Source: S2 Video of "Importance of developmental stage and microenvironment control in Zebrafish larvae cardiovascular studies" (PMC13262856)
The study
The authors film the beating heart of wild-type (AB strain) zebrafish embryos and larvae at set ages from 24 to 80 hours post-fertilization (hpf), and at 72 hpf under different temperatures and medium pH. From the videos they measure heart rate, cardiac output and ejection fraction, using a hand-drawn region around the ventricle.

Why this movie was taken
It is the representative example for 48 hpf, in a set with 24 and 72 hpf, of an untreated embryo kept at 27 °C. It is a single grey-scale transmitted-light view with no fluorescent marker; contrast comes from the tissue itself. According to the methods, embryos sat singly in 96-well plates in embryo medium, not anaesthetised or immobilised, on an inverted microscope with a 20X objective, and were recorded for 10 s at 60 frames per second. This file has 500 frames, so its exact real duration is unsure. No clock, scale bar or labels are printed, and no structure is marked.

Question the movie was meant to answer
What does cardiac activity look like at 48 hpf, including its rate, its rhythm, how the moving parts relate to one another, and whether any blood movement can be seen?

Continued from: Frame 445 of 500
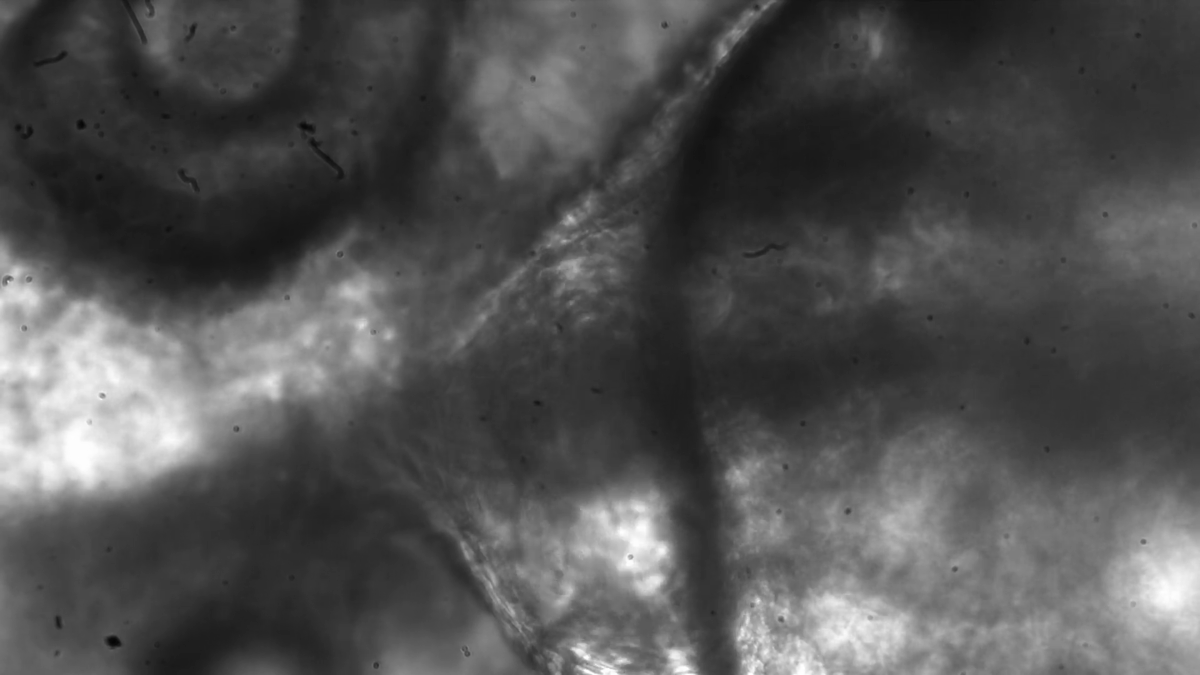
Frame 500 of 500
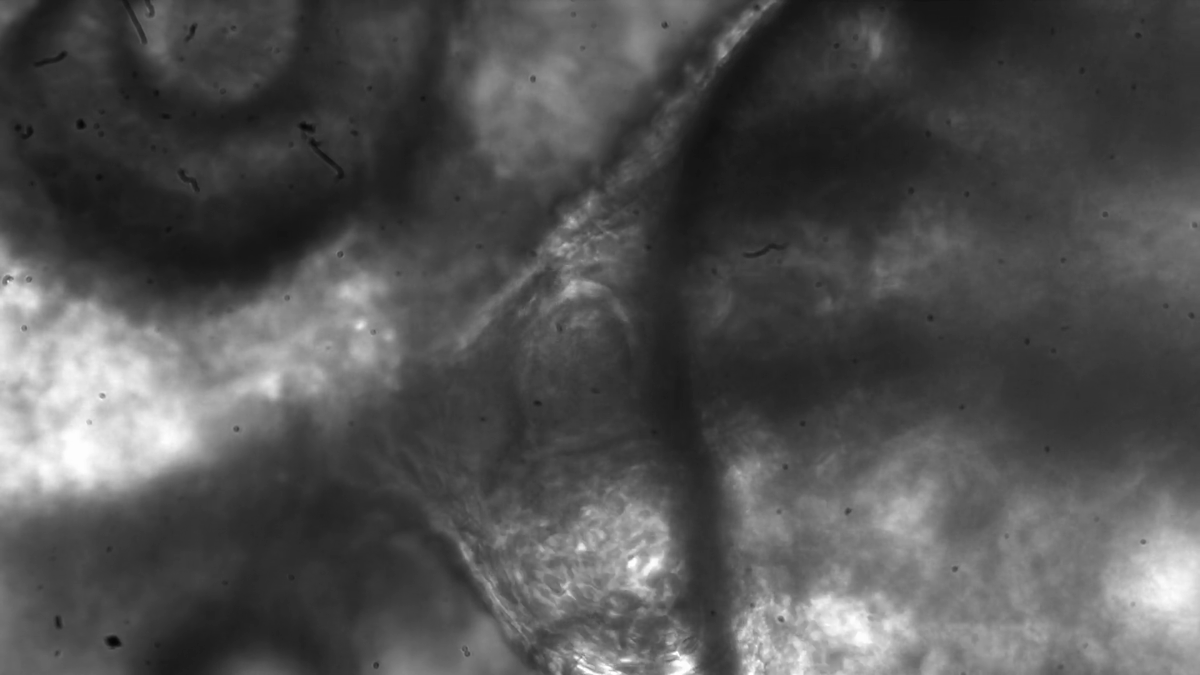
The heart ends the movie in ventricular systole with the atrium refilling. The ventricle has finished narrowing to an oval with a faint inner contour and is holding it, while grain, probably packed red blood cells, fills the atrium. This state closely repeats that of 20 frames earlier, so the rate stays near 177 beats per minute at 60 frames per second (about 147 if 500 frames span 10 s). The ventricle lets go 24 times in the movie at even intervals, with no pause or lost coupling.

The latest beat shows atrial filling again. As the ventricle begins to contract, the inset atrial wall travels outward over about five or six frames until it lies against the body wall, and grain spreads behind it. A relaxing chamber taking in venous blood would do this; loss of focus alone would not explain the travel. The junction then reappears as a dark line drawn toward the ventricle.

The movie therefore supports regular, alternating contractions and probable blood movement in the atrium, but not measured ejection or exclusion of backflow.

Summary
The 48 hpf heart works as two muscular chambers in series that beat in turn. From other work, inflow pacemaker cells trigger the atrium, and conduction delay at the atrioventricular canal lets the ventricle follow (PMC8558220). Here the ventricle narrows to an oval over about nine frames, to roughly 55% of its full width across the middle, and holds it for about seven more, while grain, probably red blood cells, fills the atrium (frames 1–15 and 500). The ventricle then springs open within about four frames, as the thin atrial wall sweeps inward and folds (frames 16–20). The ventricle is thus contracted for about four fifths of the cycle. Atrial emptying precedes ventricular contraction by about four frames; swapping the two identities would require a delay of about 16, so the assignment is probably right.

Each beat averages 20.4 frames: 0.34 s and 177 beats per minute at 60 frames per second, or 0.41 s and 147 if the file spans 10 s. The longer beat is likelier: the beat lengths of the 24 and 72 hpf clips match their stated mean rates (108 and 173) only if those files, too, span about 10 s, assuming each clip beats near its stated mean. Neither chamber shows lasting dilation or shrinkage.

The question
The movie answers it largely for rate and rhythm and partly for flow. The ventricle lets go 24 times, with intervals of 19.6 to 20.9 frames and no missed beat. Variation is under 2%, near the limit set by the frame spacing. Atrium and ventricle, timed separately, share the same period, so coupling is one to one. Rate is probably about 147 beats per minute, or 177 if the file really runs at 60 frames per second. Blood movement is well supported in the atrium: the grain forms a new pattern on every beat, whereas the folds and the contracted ventricular wall repeat closely. Faint specks in the relaxed ventricle also differ between beats and may be arriving cells. I can't follow cells through the canal or into the outflow tract. Ejection, backflow, cardiac output and ejection fraction aren't established here. From other work, some reverse flow through the canal is normal at this age (PMC2773122).

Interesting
1. The atrioventricular junction shifts toward the ventricle during each systole. The ventricle may act partly as a piston, helping draw blood into the atrium. I am fairly sure of the movement but unsure of its role: late in systole the far arch shifts outward too, so part of the travel may be the whole ventricle moving, perhaps pushed by the filling atrium. Light-sheet imaging of labelled myocardium and red cells could compare junction displacement with venous inflow, including when atrial contraction is blocked.

2. The ventricle narrows slowly, holds, then opens two to three times faster than it closed. The atrial wall starts inward at the same moment, so rapid opening may come from atrial contraction, from stored elastic energy, perhaps in the cardiac jelly, or from rapid calcium removal; ventricular suction could even help empty the atrium. My confidence in the asymmetry is high and in any cause low. Simultaneous calcium and wall-motion imaging of both chambers, with hyaluronan digestion, would separate these explanations.

3. The atrial wall folds similarly each beat, and grain largely gives way to folds. The thin wall may buckle at preferred places as the atrium empties. Confidence in repeated folding is high, and in near-complete emptying low, because grain could leave focus. Volumetric imaging with labelled atrial myocardium and erythrocytes would measure residual blood and locate the folds.

